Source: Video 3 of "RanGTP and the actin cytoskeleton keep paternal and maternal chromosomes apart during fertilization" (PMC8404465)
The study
The authors film living mouse eggs and zygotes to ask how the sperm's chromosomes are kept from being lost while the egg finishes its own meiosis. Part of the work looks at the egg surface before fertilization, at Juno and CD9, two egg membrane proteins needed for sperm fusion.

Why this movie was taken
It follows the discrete Juno/CD9-containing structures on the surface over time in living eggs. The egg is from a wild-type (B6D2F1) female, with the zona pellucida (outer coat) removed by collagenase; no drug treatment is stated. Eggs were labelled with fluorescent primary antibodies to Juno and CD9 and imaged with an Airyscan (high-resolution confocal) detector. Only the Juno signal is shown, as a single greyscale panel: brighter means more Juno antibody. Chromosomes are not shown. Frames are 1 min apart; the printed clock runs from 0 to 11 min from the start of imaging. No scale bar is visible.

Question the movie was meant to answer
Do the Juno structures on the egg surface change over time, and does their behaviour differ between regions of the surface?

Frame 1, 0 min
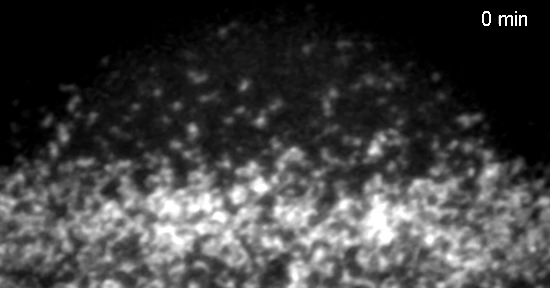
This is the surface of an unfertilized mouse egg, stripped of its zona so that antibodies can reach the plasma membrane. Juno, a GPI-anchored protein, is the receptor for sperm Izumo1, and CD9 is a tetraspanin that helps shape microvilli and supports fusion. From other work, both are abundant over the microvillar cortex. Juno is low, and CD9 low or absent, over the smooth, actin-rich cap that overlies the metaphase II spindle, where sperm rarely fuse [PMC10450504].

The egg is already polarized at this first time point. Juno is packed into a dense meshwork of clumps, short curved strands and partial rings around the base of a bulging dome, while the dome itself carries only scattered, separate puncta on a nearly dark membrane. The dome is probably the cap over the spindle, though the chromosomes are not shown to confirm it. The boundary is graded, with clusters thinning out toward the dome, so Juno is depleted there but not strictly excluded. The clusters may be groups of microvilli, but in fixed eggs Juno is richer in the flat membrane between microvilli [PMC10450504], and antibody crosslinking could also gather it into patches.

A single frame cannot show whether these structures are fixed or mobile. The next minutes test whether they move, merge or disappear, and whether those on the dome behave differently from those in the dense zone.

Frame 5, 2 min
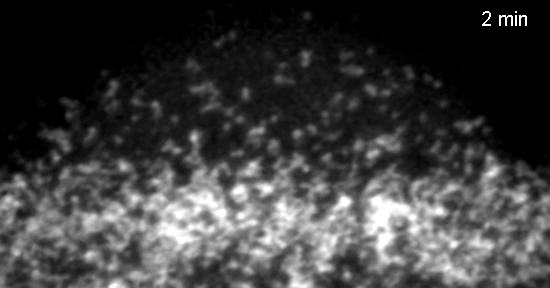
The egg's cap sinks toward its base within two minutes and carries its Juno structures with it, while the polarity of the surface holds: the cap stays Juno-poor and the surrounding zone Juno-rich. Recognisable puncta at the summit and mid-cap shift by about 6 to 7% of the cap's visible height, nearly in parallel. The dome's outline comes down by a similar amount at the summit and on its flanks. The dense zone shows no net shift, so simple drift of the whole egg is a poor explanation. A cap that flattens, or an egg that tilts as it shifts, would move the puncta without any sliding over the membrane. Flow of cortical actin away from the cap could add to this, but would not by itself lower the outline.

Within the dense zone, Juno clusters mostly rearrange locally. Strands and partial rings change shape, and a compact cluster brightens at the border. Microvilli bending or regrouping could do this, as could Juno moving between clusters. Additional puncta are visible near the top of the dome, but whether they formed there or came into focus is unclear.

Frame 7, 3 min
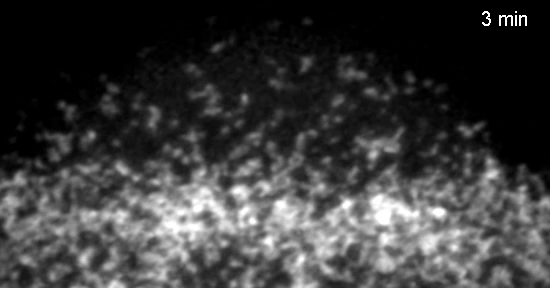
The egg's cap keeps settling, and its scattered Juno structures again shift toward its base with it. Recognisable puncta from the summit to the lower cap keep their identity while moving the same way at similar speed, about 3% of the cap's height in this minute. Spots on the very rim of the dome come down as well. A branched cluster at the border moves less, and the dense zone hardly moves. That contrast argues against drift of the whole egg, but it is what a flattening or tilting dome would produce. Cortical actin may also carry the structures, but nothing here tests that.

The Juno-rich zone instead remodels in place. A bright ring around a central spot loses its form within this minute, leaving a compact patch beside a strand, while a neighbouring cluster brightens without moving. Along the border, some Juno now lies in short, straight rods, possibly microvilli seen lengthwise. Microvilli tilting or bunching could explain these changes, as could antibody-driven clustering or small focus shifts. The Juno-poor cap persists throughout.

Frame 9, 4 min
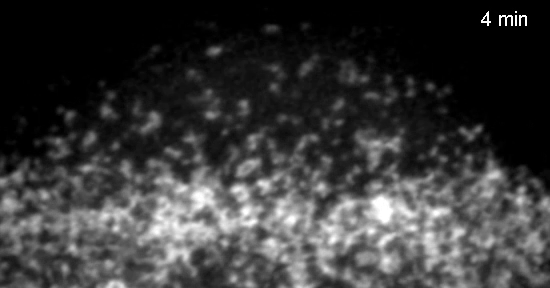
The egg's cap continues to lower, bringing its sparse Juno structures toward the base, and their movement fades out at the border. Puncta from the summit to the lower cap step the same way, while the branched border cluster and the brightest cluster in the dense zone move little or not at all. A roll of a round egg in place should carry the border at least as far and leave the rim still, so that explanation alone is weakened. The rim spots sink too, however, which favours flattening of the dome, or a tilt combined with a shift of the egg. Outward cortical flow that meets resistance where microvilli are dense could contribute, but it is not needed to explain the pattern.

Cap structures also remodel as they travel: one branched cluster separates into distinct spots. At the border, a patch opens into an elongated loop, and a row of small spots gives way to a short rod. Within the dense zone, one bright spot fades beside a persistent neighbour. Microvilli regrouping or tilting could explain these changes, though focus shifts could contribute.

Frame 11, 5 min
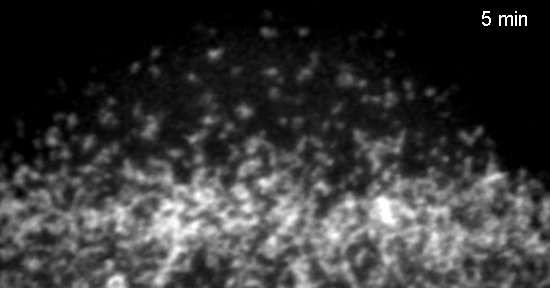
The egg's cap keeps coming down with its Juno structures. Puncta from the summit to the lower cap again step toward the base, those on the lower cap nearly as far as those above, and the motion dies out only around the border, where the loop stays almost in place. The rim spots sink at the same pace as the puncta below them. Cap puncta move nearly in parallel rather than spreading apart, so nothing yet shows Juno sliding over the membrane; flattening of the dome, perhaps with a slight tilt, accounts for the pattern as well as cortical flow does. Extra puncta on the upper flanks could be newly formed, newly in focus, or carried over from the far side.

Juno in the border and dense zone again remodels in place. The border loop fills in to become a curved patch, a hooked strand becomes an inverted V, and the brightest cluster lengthens into a short rod. A straight rod also sharpens at the dome's edge, and a long strand emerges deeper in the dense zone. Probably microvilli are tilting or aligning into bundles, though antibody crosslinking or a focus shift could also contribute.

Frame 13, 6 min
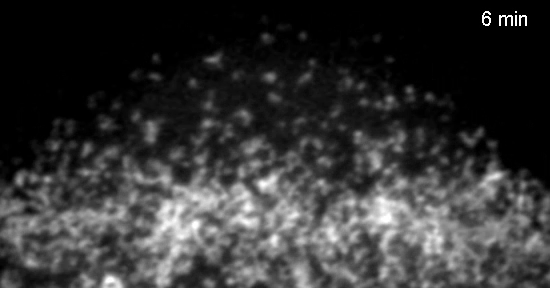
The egg's cap keeps sinking at about the same pace, and its Juno structures go with it. Summit and mid-cap puncta step toward the base again, and one near the summit changes from compact to branched without losing its identity. The motion now stops higher up: most lower-cap puncta hardly advance, although on one flank a distinct spot still moves clearly. The V-shaped cluster and the rod at the opposite edge stay nearly in place, and the dense zone as a whole shows at most a trace of movement toward the cap. Rim spots sink with the summit, as in a flattening dome. Cortical flow slowed among denser microvilli could add to the gradient.

Near the border, Juno patterns turn over without net travel. The branched cluster, recognisable in earlier minutes, splits into smaller spots, while another border patch brightens. In the dense zone, the brightest rod broadens into a diffuse patch, while the long strand persists, and loops on one flank give way to a more continuous band. Microvilli probably regroup or tilt, so some of these assemblies last only minutes, though focus shifts could contribute.

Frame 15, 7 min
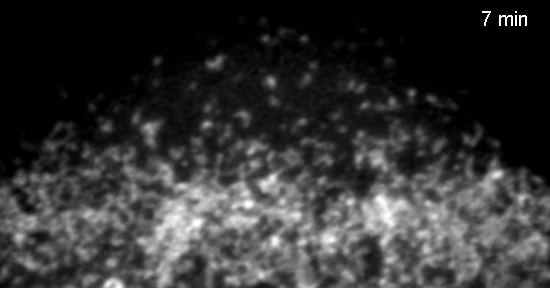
The egg's surface now moves in two opposite directions. Juno spots near the summit and on the upper mid-cap still step toward the base, those on the lower cap almost stop, and clusters at the border and in the dense zone shift slightly the other way, toward the cap. A sinking summit with rising shoulders fits a dome that is flattening, or an egg that tilts as it shifts, better than one-way flow off the cap. The arc-shaped cluster, lying where the motion changes sign, barely moves.

Not every cap structure persists. Several faint puncta on the upper and middle dome dim or vanish as brighter neighbours travel on, so the mid-cap looks slightly emptier. They may have disassembled, been shed or taken up, or simply left focus. The branched summit cluster stays branched, its three arms giving way to a broad, two-lobed form.

At the border, a stubby rod opens into a Y without advancing, a thin upright strand appears, and the rod at the dome's far edge shrinks to a spot. Deeper in, separate strands merge into a broader band while dark gaps widen elsewhere. Microvilli are probably regrouping locally, though a focus shift could also open these gaps.

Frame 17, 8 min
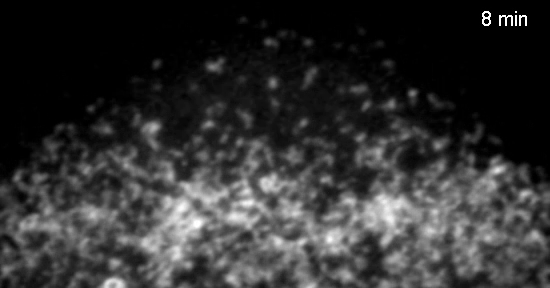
The egg's summit keeps sinking while its shoulders rise. The paired summit spots and the branched cluster beside them step toward the base again, most mid-cap spots move only slightly, and the lower-cap cluster hardly moves. The border and dense zone move toward the cap for a second minute, on both flanks, and most clearly beside the bright border cluster, where the shift is about as large as that of the summit. The V-shaped cluster dims a little. These opposed movements are what a flattening dome would produce, perhaps with a tilt, so they weaken the case for cortical flow alone. The two could act together.

Cap structures change shape without being lost. A compact mid-cap spot lengthens into an oblique rod, a neighbouring pair becomes a short bar, and the arc lower down straightens. On the flank, an upright rod shortens to a spot, while a continuous band deeper in opens into arches around dark gaps. Microvilli probably tilt and regroup here, though changing focus could contribute. The cap stays Juno-poor throughout.

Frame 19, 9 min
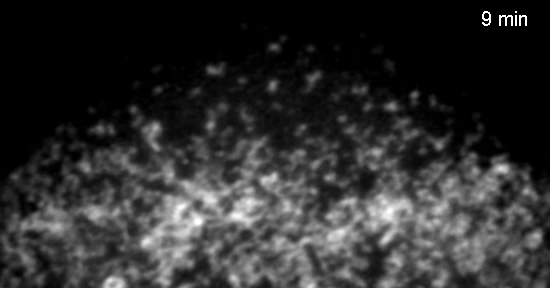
The egg's summit continues to come down, faster than the rest of the cap. The paired summit spots and fainter neighbours move clearly toward the base, a mid-cap spot moves less, and the lower cap is still. The border and dense zone keep edging toward the cap, more slowly than in the minute before, and the flank's bright border cluster does not return to its earlier place. The shift was therefore not a brief, elastic deformation. Summit and shoulders continue to converge, so steady flattening or a slow tilt of the dome remains the simplest reading, with cortical flow a possible addition.

Juno assemblies remain changeable as they travel: the oblique rod on the mid-cap gathers into a compact, branched cluster, while spots on both upper flanks fade. In the dense zone, large patches hold position as their fine strands reorganise. On one flank, an arch at the egg's edge loses its form and the surrounding mesh dims, while a short rod sharpens elsewhere in the dense zone. Microvilli probably tilt and regroup there, though a focus change could explain the dimming.

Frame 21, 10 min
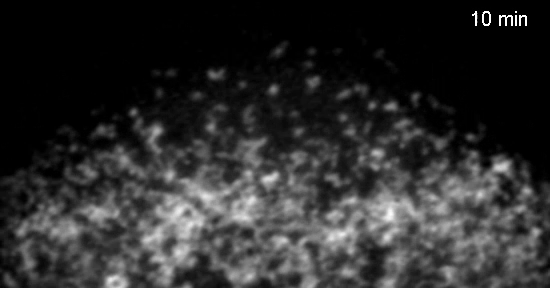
The egg's cap keeps lowering from the top. Juno spots at the summit and upper cap step toward the base, mid-cap spots move about a quarter as far, and the bright clusters at the border and in the dense zone stay nearly in place this minute. The rim spots again come down with the summit, so most of this apparent travel still fits settling of the dome; cortical flow slowing among denser microvilli is not excluded.

Cap structures again change form while travelling. The paired summit spots become a short oblique rod, the branched cluster beside them keeps its two lobes, and an oblique bar appears beside a pair on one flank. A second spot also becomes visible on the opposite upper flank, either newly formed or newly in focus.

Where that flank meets the dense zone, Juno in a compact spot gives way to a cup-shaped strand, while larger patches nearby persist but change outline. Deeper in, dark gaps widen. Microvilli are probably tilting and regrouping within a slower cortex, although a small focus change could contribute.

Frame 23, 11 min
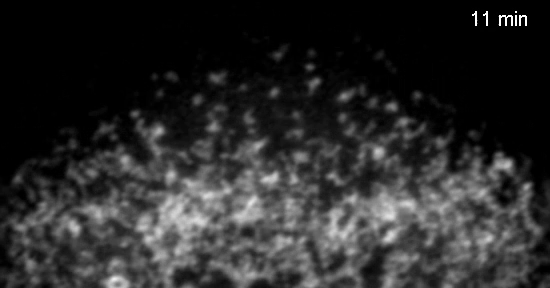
The egg ends the recording with its summit still sinking. The oblique rod at the summit and the branched cluster beside it step toward the base again, but on average mid-cap spots have stopped, and on one flank they edge back toward the summit, together with the border and dense clusters. The cap is not emptied: many individual puncta can be followed from the first frame and are still on it, closer together because the visible cap has lost nearly half of its height. No replenishment is needed to explain why they remain.

In the dense zone, Juno again reorganises in place. On one flank, separate spots along the egg's edge give way to a long, curved strand, while the bright border cluster changes outline above a persistent dark gap. Microvilli probably align or tilt there, though a focus shift could also reveal such a strand.

Over 11 minutes, then, the Juno structures are dynamic and behave regionally: orderly displacement on the sparse cap, local remodelling where they are dense. Flattening or tilting of the dome explains much of the displacement, because its outline sinks with the puncta. Actin-driven cortical flow may contribute, but without an actin label or inhibitor it cannot be told apart.

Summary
The unfertilized egg keeps Juno, its receptor for sperm Izumo1, unevenly distributed: sparse clusters on a domed cap, probably over the meiotic spindle, and a dense, probably microvillar, meshwork around it. That polarity is present at 0 min and holds to 11 min, although Juno structures move throughout. Between 0 and 5 min, puncta over most of the cap step toward its base nearly in parallel, by about 3% of the cap's first visible height per minute. After that the motion is increasingly confined to the summit. One spot near the summit can be followed from 0 to 11 min; it is compact at 4 to 5 min, branches at 6 min and stays lobed. The dense zone remodels within a minute or two but hardly travels until about 6 min, when it begins to edge toward the cap. The dome's outline sinks throughout, at the summit and on the flanks, and the visible cap loses nearly half of its height. Flattening of the dome, or a tilt combined with a shift of the egg, therefore explains much of the apparent travel. In other work, the F-actin cap, whose formation needs Arp2/3, generates a polarized flow of filaments [PMC8448345]; such flow may contribute here.

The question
Yes, the Juno structures change, and their behaviour differs by region. On the cap, discrete clusters are displaced in order toward the dense zone, best seen in the summit spot from 0 to 11 min. In the dense zone, clusters change shape and brightness with little net travel, apart from a small shift toward the cap, clearest from 6 to 8 min. The movie answers the descriptive question clearly but not the mechanism: the surface itself moves, so travel of Juno over the membrane is not shown. It shows one egg, one marker and no actin or chromosomes. The dense zone's signal also falls steadily by about a third, probably from bleaching or antibody loss, so dimming alone is weak evidence for disassembly. Focus changes and antibody crosslinking could account for some of the remodelling.

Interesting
First, the lower cap looks more crowded at 9 and 11 min than at 0 min, but the puncta on the central cap do not increase while its height nearly halves. Compression of the visible cap explains the crowding without delivery of Juno to the border. Confidence is moderate, because depth is unknown. Three-dimensional tracking against a uniform membrane label would separate flow from shape change.

Second, summit and shoulders approach each other from 6 min onward, with the cap sinking and the dense zone rising. This could be a flattening cap, a relaxing cortex or a turning egg; a plain roll of a round egg fits the speeds poorly, but whole eggs do turn in the dish in a companion recording. The cause is uncertain. Three-dimensional imaging of outline, actin and chromosomes, with and without Arp2/3 inhibition, would test it.

Third, a bright ring deep in the dense zone, partly cut off by the edge of the view, is clear from 5 to 11 min while the mesh around it reorganises. It may mark an unusually stable microvillar or membrane assembly. Its persistence is fairly clear, its identity a guess; correlative electron microscopy and Fab labelling would distinguish structure from antibody patching.

